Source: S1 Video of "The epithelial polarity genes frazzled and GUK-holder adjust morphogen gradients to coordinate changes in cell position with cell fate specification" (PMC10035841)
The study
The authors examine the Drosophila blastoderm, where cells lie in a single layer at the embryo surface. They map cell density in fixed embryos, film live embryos, and use mutants to test how patterning signals along the dorso-ventral axis relate to where cells are and which fates they take.

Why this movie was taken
It is part of the basic description of normal embryos. Earlier live work followed nuclei with Histone-GFP; here the cell outlines are followed instead. A live, dechorionated, otherwise wild-type embryo expresses E-Cadherin/Shotgun tagged with GFP (green), which labels cell contours. One panel shows the dorsal surface, with the long axis of the embryo horizontal; which end is anterior is not labelled. According to the methods, filming began right before cellularization and lasted about 1 to 1.5 h, with confocal Z-stacks 3 min apart. No clock or scale bar is visible in the first and last frames.

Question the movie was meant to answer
What, if anything, happens to the position, size, shape and neighbour arrangement of cells on the dorsal surface during cellularization, and where?

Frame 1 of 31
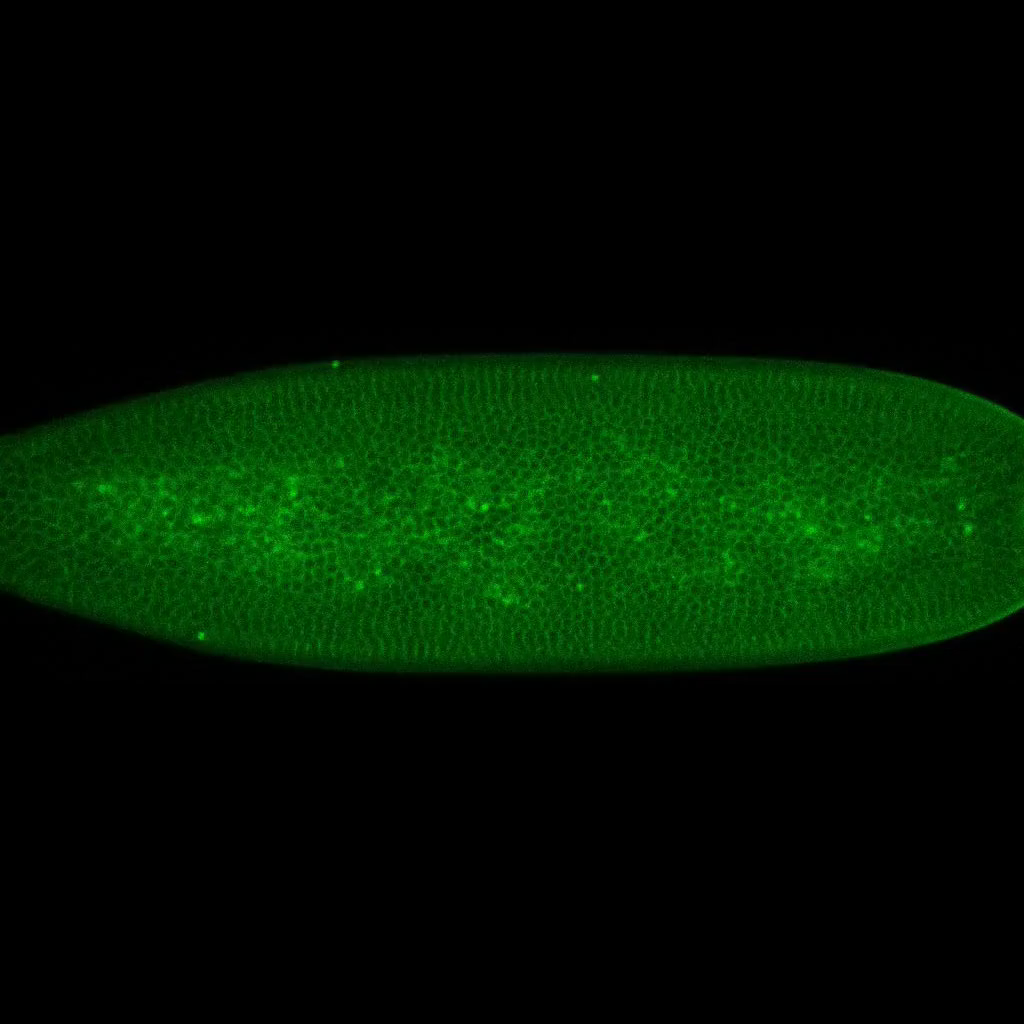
The embryo is a syncytial blastoderm, probably just starting to turn into an epithelium. After thirteen rounds of nuclear division without cytokinesis, some 6,000 nuclei sit beneath one shared plasma membrane. In cellularization, which takes about an hour, membrane delivered from internal stores grows inward between the nuclei, with an actomyosin network at its leading front, and walls each one into a columnar cell. E-Cadherin, coupled through catenins to actin, gathers into spot junctions that later mature into an apical belt (PMC12324375), so the GFP fusion marks both cell borders and the contacts that transmit force.

Meanwhile the Dorsal gradient and, dorsally, BMP signalling assign fates around the circumference. The movie asks whether cells on the dorsal side hold their places, sizes and neighbours as this happens.

At present the dorsal sheet is a mosaic of small, roughly polygonal territories with no obvious fold. They look somewhat larger toward the tapered end than at mid-embryo, though the faint outlines make this provisional. E-Cadherin outlines them only weakly over a diffuse background, as expected while junctions are immature. Brighter blotches along the dorsal midline, not confined to borders, may be apical or vesicular E-Cadherin not yet in junctions, or material lying over the cells. Midline and flank borders are visible together, so the view is probably a projection through depth, in which steep flank cells look narrow.

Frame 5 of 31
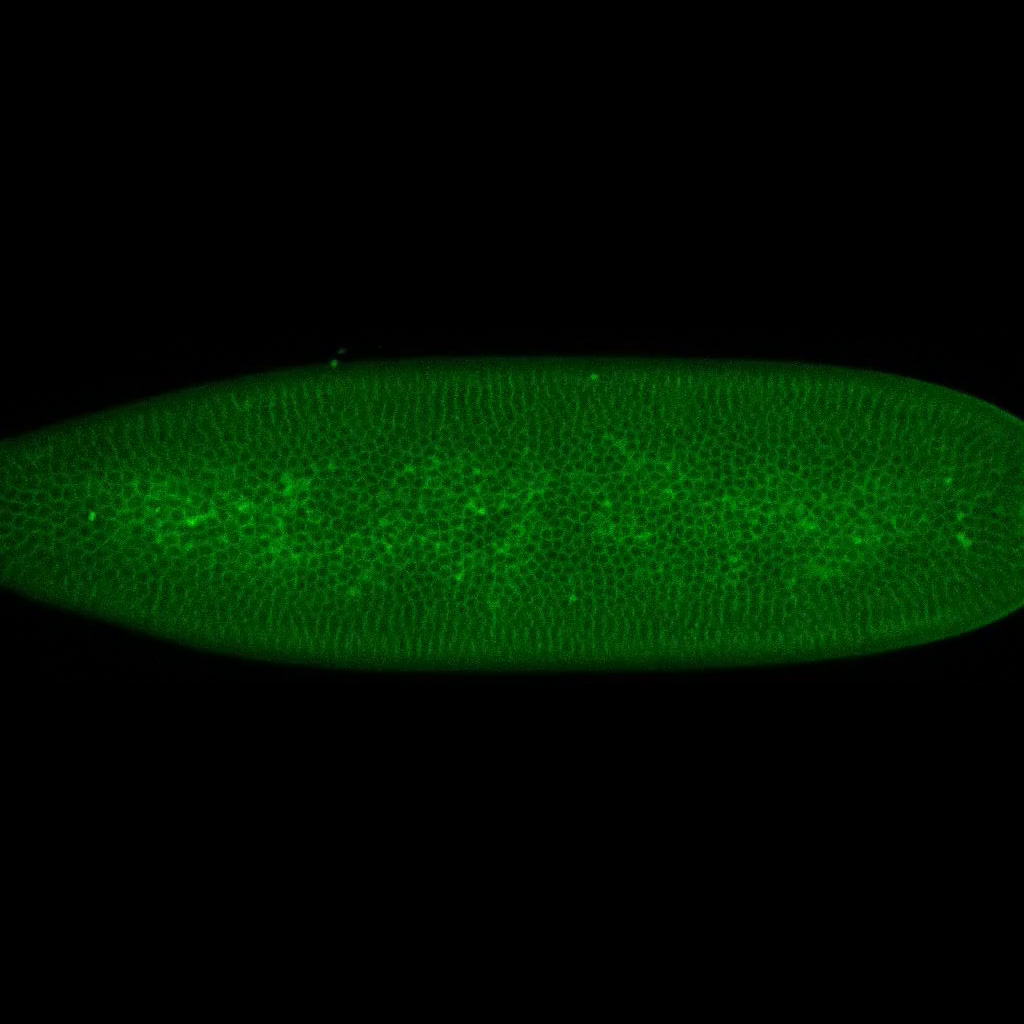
The dorsal blastoderm is becoming better partitioned and its cells start to shift, slightly, toward the middle of the embryo. Frames 2 and 3 are identical, so this stretch covers three intervals, about 9 minutes. E-Cadherin-GFP outlines grow easier to follow near the midline, mostly because the diffuse signal between them fades, most obviously by the last frame. Membrane insertion between nuclei and the gathering of E-Cadherin into spot junctions would probably produce this.

Cell outlines near the tapered end move about half a cell width toward mid-embryo, those at the blunt end barely move, and those on both flanks edge toward the dorsal midline by about a fifth of a cell. This is small, but the inward direction is shared, and in other embryos nuclei flow from both poles toward the middle at this stage, most strongly dorsally (PMC1794437).

The midline blotches dim but several persist. Near the tapered end they drift toward the pole, against the cells around them, so they are probably not fixed parts of those cells. I see no fold, division or newly enlarged group of cells.

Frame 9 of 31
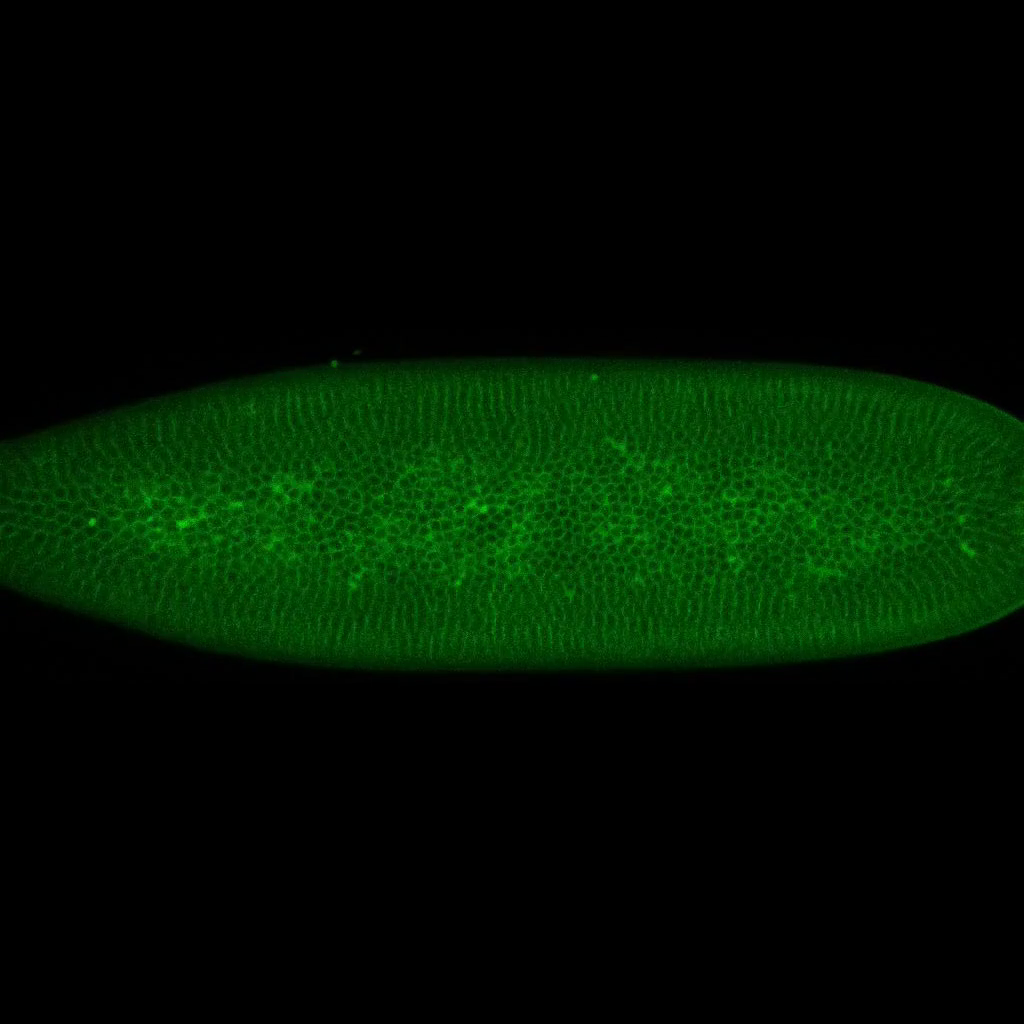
The dorsal blastoderm keeps building its cell walls while its cells continue a slow inward drift. On the flanks, the E-Cadherin lines running around the circumference become longer and more continuous and reach nearer the dorsal midline. These are probably lateral membranes seen at a slant, so their growing length suggests E-Cadherin spread along furrows that are deepening; real lengthening of cells around the circumference could look similar.

Nearer the midline the cells remain compact polygons, and their outlines stand out better against the background, which fits E-Cadherin continuing to concentrate at borders. In about 6 minutes (frames 5 and 6, and 7 and 8, are identical), tapered-end cells advance another third of a cell width toward mid-embryo and flank cells about a quarter of a cell toward the midline, with only a slight opposite drift at the blunt end.

An elongated bright patch near the tapered end slides steadily the other way, toward its pole, by about half a cell. It therefore moves relative to the cells beside it, and probably lies over them or in a mobile superficial pool. No fold or newly enlarged group of cells has appeared.

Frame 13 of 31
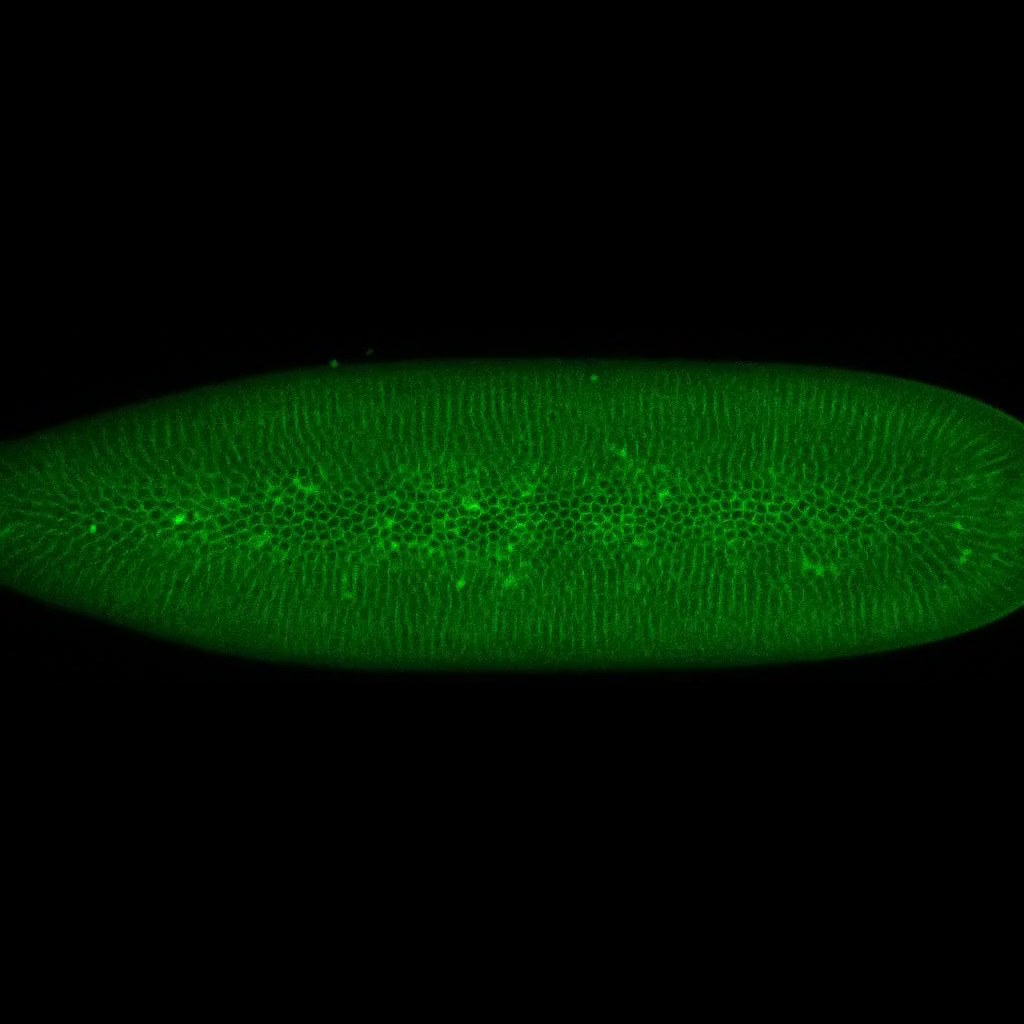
Cellularization progresses, and the dorsal sheet is now clearly converging. Over about 9 minutes, cells near the tapered end move three quarters of a cell width toward mid-embryo, those near the blunt end move nearly half a cell the opposite way, and cells on both flanks move about half a cell toward the dorsal midline; mid-embryo midline cells hardly move because the movements meet there. Mid-dorsal cells occupy roughly a tenth less area than before, as expected if the same cells are being packed closer.

E-Cadherin outlines near the midline become brighter, more continuous rings around darker interiors, which fits lateral membrane growth and E-Cadherin gathering into junctions.

The band of cells seen as closed polygons narrows from both sides by nearly half, with the largest loss just after frame 9, as long circumferential lines reach inward. That is far more than the flank cells move, so it mainly reflects E-Cadherin extending deeper along lateral membranes that are viewed at a slant, though real circumferential elongation remains possible.

Bright patches near the tapered end still do not travel with the cells, which weakens the idea that they are E-Cadherin awaiting assembly into local junctions. I see no division or fold.

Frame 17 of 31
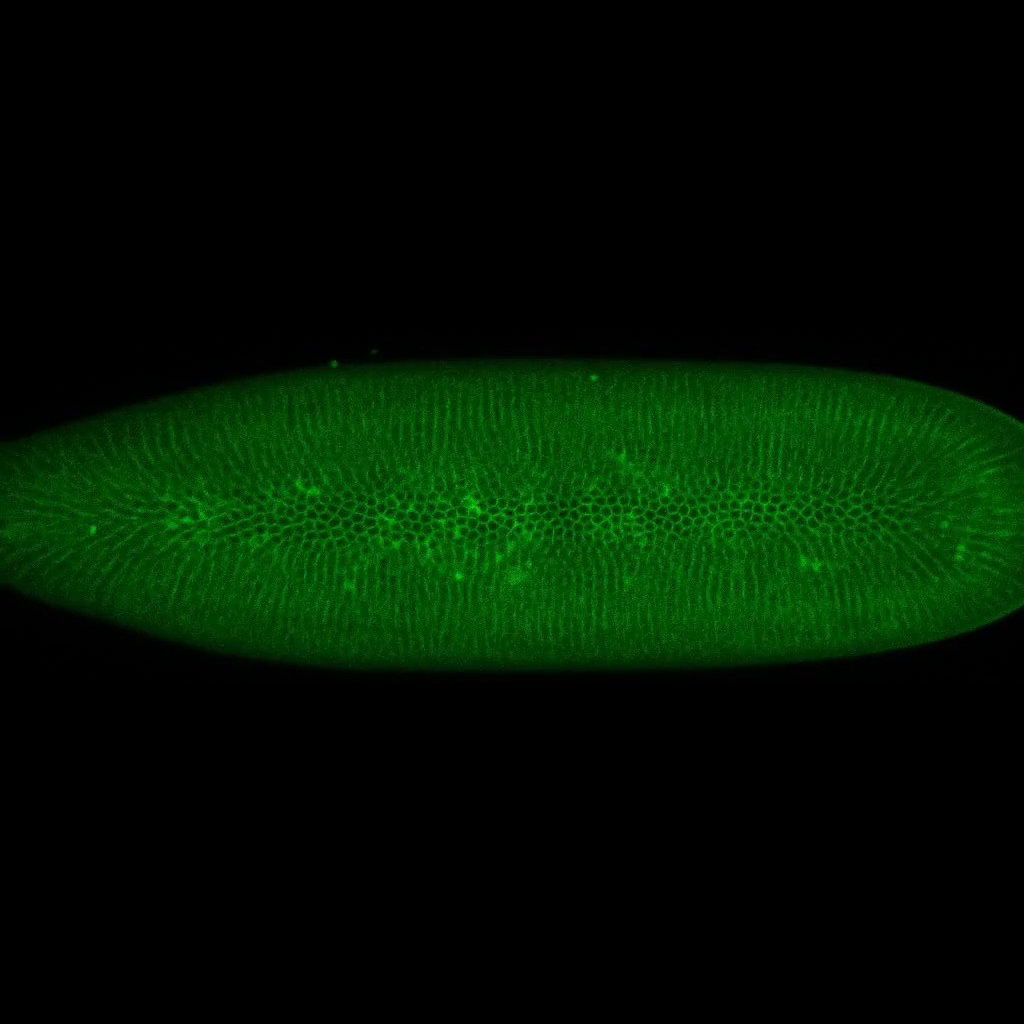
The dorsal sheet continues to be partitioned into cells and to converge, somewhat more slowly. In about 6 minutes, cells at both ends move roughly a third of a cell width toward mid-embryo, and cells on both flanks about a quarter of a cell toward the midline. Mid-dorsal cells shrink only slightly, so compaction is gradual and spread over many cells, with no sign of one group constricting.

Neighbouring cells keep touching one another as they move. Nearly all contacts that can be followed near the midline survive since frame 10, so the sheet tightens without cells changing partners.

Midline cells keep crisp E-Cadherin outlines around dark interiors as the diffuse signal declines a little more. The band of closed polygons loses about another third of its width, mostly rows at its edges, and shortens at both ends of the embryo, where outlines become lines running toward the poles. Loss all around the band fits E-Cadherin reaching deeper along lateral membranes wherever the surface curves away. It happens faster than the cells move, so band width does not measure their convergence. No division or fold is visible.

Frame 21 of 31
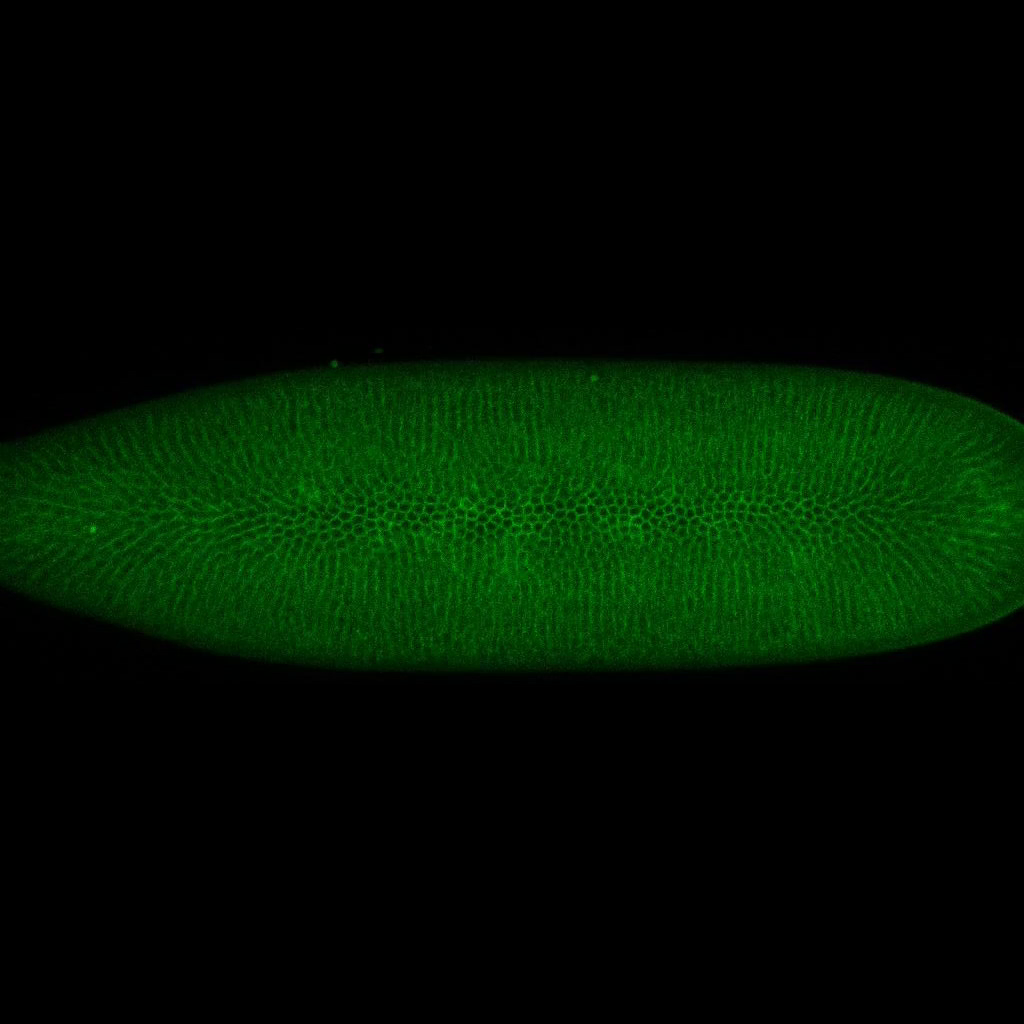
The dorsal cells keep their walls and neighbours, while the convergence toward mid-embryo speeds up, especially from the blunt end. Over about 9 minutes, cells closest to the blunt end move more than a cell width toward the middle, cells near the tapered end move half to most of a cell width the other way, and mid-dorsal cells stay nearly still between them. The shift fades smoothly with distance from each pole, so the cells are being packed closer along the axis; cells toward the blunt end lose area while those in the centre change little. Inward movement on the flanks is now slight. This sheet-wide pattern matches the nuclear flow described in other embryos (PMC1794437), though the images do not show what drives it.

The bright E-Cadherin patches largely disappear. Several flank patches fade first, and the large midline patch lasts until just before the current frame, then dims sharply. Neighbouring borders do not brighten as they fade, so transfer into junctions is not shown; a superficial pool being cleared or endocytosed would fit.

The strip of closed polygons first loses outer rows, then partly regains them around mid-embryo, with cells of much the same size. I see no division, fold or clear neighbour exchange.

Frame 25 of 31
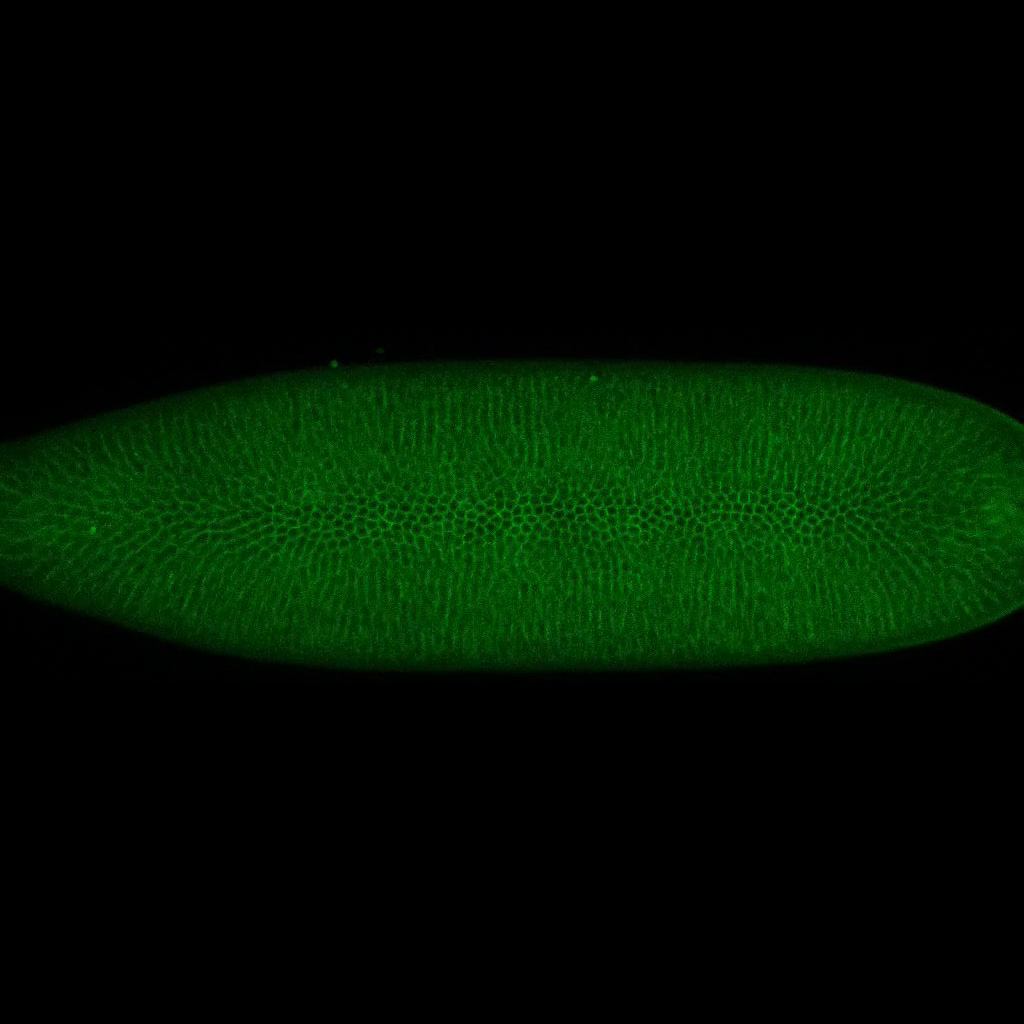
The dorsal sheet now converges at its fastest along the embryo's long axis. In about 6 minutes, cells near each end move roughly a full cell width toward mid-embryo, with the displacement falling smoothly to almost nothing in the middle. A bright multicellular contact near mid-embryo barely moves because it sits where the two streams meet, so its stability does not mean that the rest of the sheet is still. Cells between the tapered end and the middle become smaller, while the central cells, already compact, keep much the same size.

Contacts near the midline almost all persist, so cells travel together and are squeezed closer, without intercalating.

The strip of closed E-Cadherin polygons keeps nearly the same width at mid-embryo and reaches a little farther toward the poles, where some streaks are replaced by closed outlines. This may mean that E-Cadherin is beginning to gather nearer the cell apices, which would shorten the slanted view of each lateral membrane.

The last patches beside the midline fade further without nearby borders clearly brightening, so their signal still cannot be traced into junctions. I see no division or fold.

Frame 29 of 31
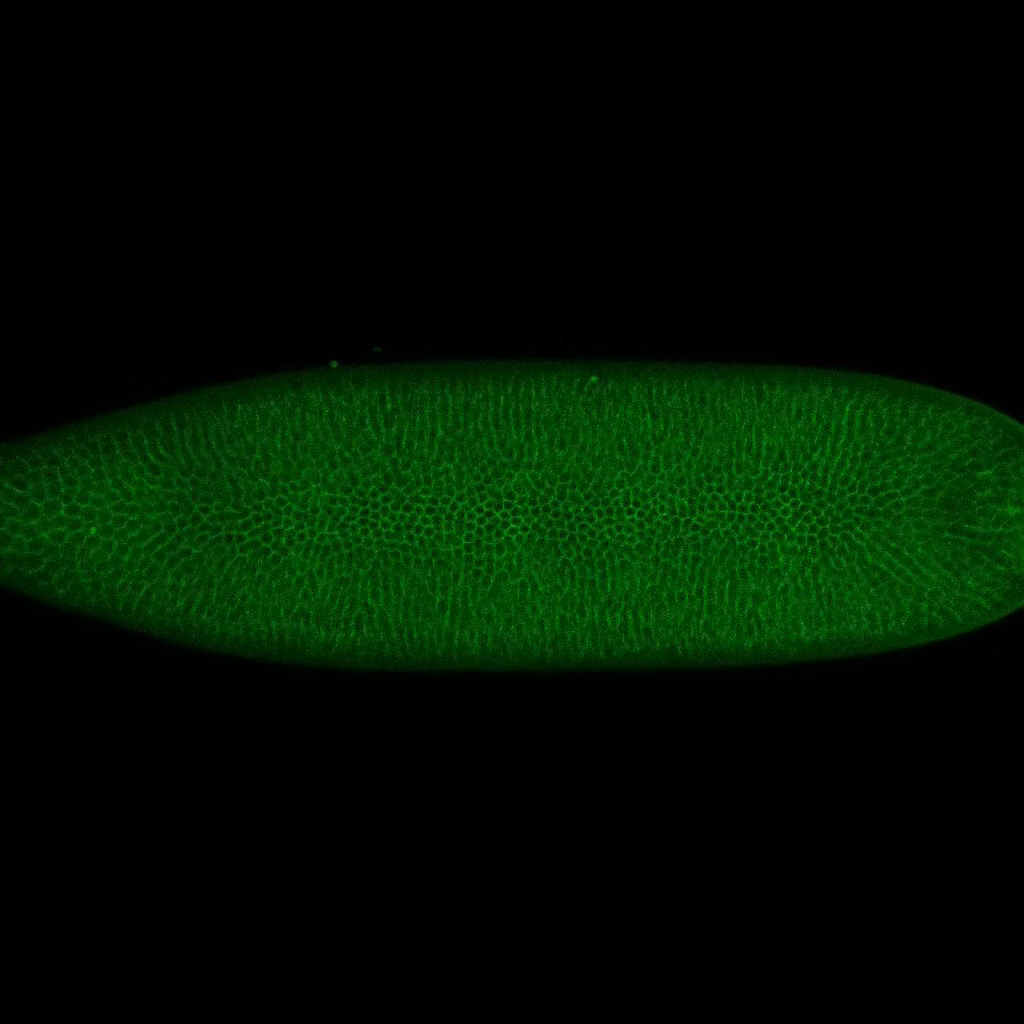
The two ends of the dorsal epithelium now behave differently. Cells from the tapered end keep moving toward mid-embryo, by up to a cell width in about 9 minutes. At the blunt end the inward movement stops and then reverses: cells nearest the pole go back toward it by half to one cell width, faster in the last interval. Whole outlines move together, so this is tissue movement. If this end is posterior, as its shape suggests, the tissue may be yielding to a pull from the midgut primordium, whose invagination stretches neighbouring tissue in other embryos (PMC4636290). A diffuse patch at the blunt end brightens, then shrinks toward the pole, leaving lines that run along the axis.

The strip of closed E-Cadherin polygons widens steadily by two or more rows while flank streaks shorten. Mid-dorsal cells do not enlarge, so cell spreading is not the cause; E-Cadherin concentrating near the apices as junctions mature explains both changes.

At the tapered end, cells previously seen as streaks show closed outlines about twice the area of mid-dorsal ones, so convergence has left a crowded mid-dorsal region and a sparser end. I see no division, definite fold or clear neighbour exchange.

